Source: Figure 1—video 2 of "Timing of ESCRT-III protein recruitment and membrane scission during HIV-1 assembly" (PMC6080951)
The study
The authors use live TIRF microscopy to film single HIV-1 virus-like particles assembling at the plasma membrane of cultured human cells, and ask how the host's ESCRT-III proteins and the ATPase VPS4 relate in time to membrane bending and to scission of the particle from the cell.

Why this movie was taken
It is a close-up of one assembly site in a HEK293T cell. Left: Gag, the viral structural protein, tagged with pH-sensitive pHluorin (mixed with untagged Gag). Right: the same site, showing the ESCRT-III protein CHMP4B tagged with mCherry. Both are shown in grey. CO2 in the medium is switched between 0 and 10% every 10 s; high CO2 acidifies the cytosol and dims pHluorin. A particle still open to the cytosol should follow these swings; after scission it should respond less. The printed clock runs from 00:00 to 16:37 (min:s), about 2.5 s per frame, although the methods give 4 s for CHMP4B experiments. No scale is given.

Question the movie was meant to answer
Is CHMP4B present at a particle's assembly site, and if so when, relative to Gag signal and to scission?

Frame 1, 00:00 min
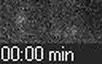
Gag, the HIV-1 structural protein, builds a particle by binding the inner leaflet of the plasma membrane and packing into a curved lattice that pushes the membrane outward, leaving a bud joined to the cell by a narrow neck. From other work, Gag's p6 domain recruits early factors such as TSG101/ESCRT-I and ALIX, which lead to polymerisation of ESCRT-III proteins, including CHMP4B, at the neck; VPS4 remodels and disassembles these polymers, and the neck is cut. The CO2 switching tests whether the neck is open: while protons and bicarbonate can exchange with the cytosol, Gag-pHluorin should dim and recover with each cycle, and after scission that swing should shrink. CHMP4B-mCherry then shows when ESCRT-III arrives relative to that cut.

At this moment assembly is probably already under way. Gag forms a faint, diffuse patch above the cytosolic and membrane background, and the whole-cell recording of this same site shows Gag accumulating here for at least the two preceding minutes. A high-CO2 phase may be dimming it further. CHMP4B has no distinct punctum matching the Gag patch; it forms a weak, uneven haze a short distance beside it, probably a cytosolic or vesicular pool, so there is no sign yet of ESCRT-III recruitment. One frame cannot show whether the neck is open.

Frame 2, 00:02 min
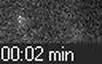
Gag is probably starting to brighten everywhere as the cytosol recovers from acidification: the Gag around the site is about 7% brighter than 2.5 s earlier, and the patch has brightened with it. The patch is still in the same place, which makes a small membrane-anchored lattice more likely than chance noise, since Gag freely diffusing in the cytosol or along the membrane would not be expected to hold one spot. A couple of points within the patch look sharper, but this is close to the frame-to-frame flicker, so it does not show growth. In other work, HIV-1 Gag lattices take minutes to fill, so a few seconds should add little.

CHMP4B still has no punctum at the matching position. Its weak haze away from the site has changed shape, probably a mobile pool and noise. ESCRT-III recruitment is therefore not detectable here, and two frames cannot test whether the site is open to the cytosol.

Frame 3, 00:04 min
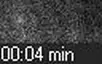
Cytosolic pH is rising: the Gag around the site has brightened in each frame and is now about 17% above its level at 00:00, as expected when CO2 falls and pHluorin recovers. This is the first visible half of a CO2 swing in the cytosol. The patch has not brightened further and so stands out less from its surroundings, which at this signal level is probably noise.

Gag still holds a faint, diffuse patch at the same spot for a third frame. That persistence favours a membrane-anchored lattice. The two sharper points from the last frame have gone, so they were flicker and not Gag subunits being added, and there is no resolvable growth over these 2.5 s.

CHMP4B again forms no punctum at the matching position. Its weak haze persists away from the site, probably a cytosolic, vesicular or out-of-focus pool, so ESCRT-III recruitment remains undetected.

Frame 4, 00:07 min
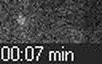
Gag at the site now brightens against a cytosol that has already recovered: the surrounding Gag holds the higher level it reached at 00:04, and the patch stands out better, with a brighter, more compact centre. A lattice exposed to the same rise in cytosolic pH would do this, because its many Gag-pHluorin molecules recover together in one spot. The patch has stayed in place for a fourth frame, which strengthens the case for a lattice anchored to the membrane rather than a passing cluster.

A few Gag molecules joining the lattice, noise, or a slight movement of the membrane deeper into the TIRF field could also contribute, and one brighter frame is not growth.

CHMP4B still forms no punctum at the matching position, and its weak haze elsewhere has only changed texture. ESCRT-III recruitment is still not detectable, as would be expected while the lattice is still filling.

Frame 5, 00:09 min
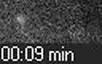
Gag keeps its raised brightness at the assembly site for a second frame, in the same place and about as bright as at 00:07, so a single-frame noise spike now explains that rise less well. The Gag around it also stays at the higher level it reached by 00:04. Site and cytosol are therefore both in the bright, low-CO2 phase, so higher pH accounts for at least part of the patch's gain over the opening frame. The brightest point has moved slightly within the patch, but by no more than the earlier flicker, so this shows neither Gag addition nor movement of the lattice.

About 9 s have passed, nearly one full CO2 phase, and acidification has not yet dimmed either pool. Only the rising half of one swing has been seen. A shared rise fits a site open to the cytosol but does not yet prove it.

CHMP4B still has no punctum at the matching position. Its weak signal away from the site has only changed texture, giving no evidence of ESCRT-III recruitment.

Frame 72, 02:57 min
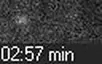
Gag has added to the lattice over these nearly three minutes while the site stayed open to the cytosol. Averaged over whole CO2 cycles, the patch is about 30% brighter than in the opening minutes, and its recent peak, at 02:44 to 02:49, is clearly above the early bright phases. At 02:57, in a dim phase, it is about as bright as it was at 00:09 in a bright one. Its apparent width is not bud size, since a particle is smaller than the resolution limit.

The assembled Gag then dims sharply from 02:49 to 02:54 and only partly recovers by 02:57. This is one of a regular series: throughout the interval the patch and the surrounding Gag brighten and dim together every 20 s, the period of a full CO2 cycle. The patch changes more than its surroundings, so the lattice itself is being acidified and released from acid, through an uncut neck. Focus drift would not keep that rhythm.

CHMP4B forms no punctum at the matching position in any part of the interval; its faint points are no stronger than noise. ESCRT-III recruitment remains undetected.

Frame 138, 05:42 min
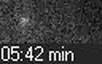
Gag at this site remains open to the cytosol, with the neck uncut. Since 02:57 the patch has dimmed and recovered with every 20 s CO2 cycle, in step with the Gag around it, swinging by a little more than a quarter either side of its mean. The latest fall runs from about 05:29 to 05:37, and by 05:42 the surrounding Gag is recovering while the patch has barely begun to. Assembled Gag is unlikely to leave and return on this rhythm, and a focus wobble would not stay locked to the CO2 period.

Lattice growth slowed. The cycle-averaged patch rose slightly to about 04:45, then slipped back, so that around 05:30 it was no brighter than near 03:00. A pause in Gag addition would explain the first part; the slip could be a small focus change or some Gag loss, and nothing here separates them.

CHMP4B still forms no punctum at the matching position at any time in the interval. An open site without detectable ESCRT-III fits a bud that has not reached scission.

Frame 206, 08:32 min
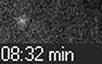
Gag has added modestly to the lattice since 05:42. Averaged over whole CO2 cycles, the patch recovers from its level near 05:30 and is about 10 to 15% brighter by 08:30 than around 06:00. The patch climbs from 08:22 to a bright, compact peak at 08:27 to 08:29, above the bright phases around 05:42. Comparing bright phase with bright phase makes pH timing a weak explanation, although deeper entry into the TIRF field could contribute.

The rise over several seconds and the sudden drop at 08:32 are too fast to be Gag arriving and leaving. The surrounding Gag rises and falls clearly with the patch, here and in every 20 s cycle since 05:42. The cytosol is therefore recovering from acidification and being acidified again, and protons still reach the lattice through an uncut neck. The patch still swings by about 30% either side of its mean, as before.

CHMP4B forms no punctum at the matching position during the interval; its faint points elsewhere are no stronger than noise. Gag is therefore building up without detectable ESCRT-III, consistent with CHMP4B arriving late in assembly, as reported in other work (PMC7551432).

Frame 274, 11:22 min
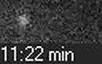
Gag continues to add slowly to the lattice, which is still open to the cytosol. Averaged over whole CO2 cycles, the patch is roughly 10% brighter than around 08:30, with most of the gain by about 10:00 and little since, so growth may be nearing a plateau.

The patch is bright at 11:07 to 11:09, falls through 11:12 and 11:14 to a low at 11:19, and has begun to recover by 11:22, and the Gag around it follows the same course. This is one more turn of the 20 s swing that has run through the whole interval. Gag leaving and returning on this rhythm is unlikely, so acidification during high CO2 explains it, with protons still crossing an uncut neck. The swing has stayed near a quarter to a third of the mean either side and shows no lasting loss.

CHMP4B forms no punctum at the matching position at any point since 08:32. Substantial Gag assembly without detectable ESCRT-III again fits late recruitment.

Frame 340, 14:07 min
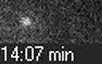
ESCRT-III has come and gone at the neck. CHMP4B appears as a punctum at the position matching Gag at 13:29, is brightest from 13:39 to 13:47, weakens through 13:59 and is no longer clearly above noise by 14:02, a visit of about 30 s. It is the only such visit since the movie began. It fits the brief recruitment after Gag assembly reported in other work, 45 ± 30 s (PMC7551432). CHMP4B's decline probably reflects disassembly by VPS4, which is not labelled here.

Gag had nearly stopped accumulating when CHMP4B arrived: the cycle-averaged patch, near its highest of the movie, gains only slightly from 13:00. A nearly complete lattice that then recruits ESCRT-III is the simplest reading.

The neck was still open throughout the visit. With CHMP4B present, Gag fell to a low around 13:37, rose to its strongest peak at 13:49 and dimmed again by 13:57. After CHMP4B faded, it recovered to a new peak by 14:04 and is still bright at 14:07, with the surrounding Gag moving in step. The swing is about as large as before CHMP4B came, so protons still reach the lattice, and recruitment and loss of CHMP4B have preceded any detectable scission.

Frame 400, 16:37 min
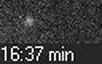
The particle has probably been cut from the cytosol. After a last full fall in step with the surrounding Gag, from 14:09 to 14:19, the patch recovers only partly, and it fails to dim with the cytosol when that is next acidified, at 14:34 to 14:39. From about 14:50 on, its swing has dropped from about a quarter of the mean either side to roughly 5 to 8%, close to noise, while the surrounding Gag keeps swinging as strongly as before. CO2 is therefore still acidifying the cytosol, but acid no longer reaches the assembled Gag. A sealed neck explains this better than focus drift, which would not remove one swing and spare the other. Scission falls at roughly 14:20 to 14:40, some 20 to 40 s after CHMP4B faded.

Gag stays at the site to 16:37 at a fairly steady brightness, about 14% below its earlier cycle average, so the particle was separated without leaving view. The fall at 16:34 to 16:37 is mostly dimming of the surrounding cytosolic Gag.

The sideways shift of Gag since 14:07 is drift of the whole field: other sites across the cell move by the same amount. CHMP4B forms no second punctum.

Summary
Gag assembles on the inner leaflet of the plasma membrane into a curved lattice that pushes out a bud. In other work, ESCRT-III, including CHMP4B, is then recruited to the neck and acts with VPS4 in cutting it. CO2 switching tests whether the neck is open, because acid reaching Gag-pHluorin dims it.

Here Gag was already assembling at 00:00 and built up slowly and unevenly, its cycle-averaged brightness nearly doubling by about 13:00 to 14:00. Until about 14:19 the patch brightened and dimmed every 20 s in step with the surrounding Gag, by about a quarter to a third of its mean either side, so the lattice was open to the cytosol. CHMP4B appeared once at the site, at 13:29, peaked at 13:39 to 13:47 and was gone by about 14:02, while Gag still swung fully. From about 14:20 to 14:40 the patch stopped following the cytosol, and its swing stayed near noise to 16:37 although the surrounding Gag kept swinging. The particle was probably cut then, and it remained in view.

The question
The movie answers this for one site. CHMP4B is present, late and briefly: it arrives when Gag has nearly stopped accumulating and stays about 30 s. It was not detectable in any earlier frame, or again after it left. The order is Gag build-up, CHMP4B arrival, CHMP4B loss, then scission about 20 to 40 s later. Scission is known only to about one CO2 cycle, because openness is sampled once per swing, and a few CHMP4B molecules below detection could have stayed until the cut. The companion site filmed with VPS4A shows the same pattern, with the Gag swing collapsing soon after a brief VPS4A visit. The kymograph crosses the printed clock and adds nothing.

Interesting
1. The neck seems to stay open for some seconds after most CHMP4B has gone. Scission may need ESCRT-III to be remodelled or removed, or a last small remnant may finish the cut. Confidence in the order is fairly high, but low in the mechanism. Faster CO2 switching, and imaging CHMP4B with VPS4 at one site, would test this.

2. Gag accumulated unevenly, slowing after about 03:45 and slipping back around 05:30 before rising again. Gag supply or lattice growth may have paused, but a small focus change is as likely. Confidence is low. Adding Gag with a pH-insensitive tag would test it.

3. A CHMP4B-rich haze lay a short distance beside the site at 00:00 and lost about two thirds of its contrast within some 15 s. That is too fast for the slow fading of the rest of the CHMP4B field, so a vesicle or other mobile pool probably moved away or out of focus. It did not overlap the Gag site. Confidence is moderate that it left, low in what it was. Endosome markers would help.

The late sideways shift of Gag is not biological: other assembly sites in the whole-cell recording move by the same amount, so it is stage drift and not release.

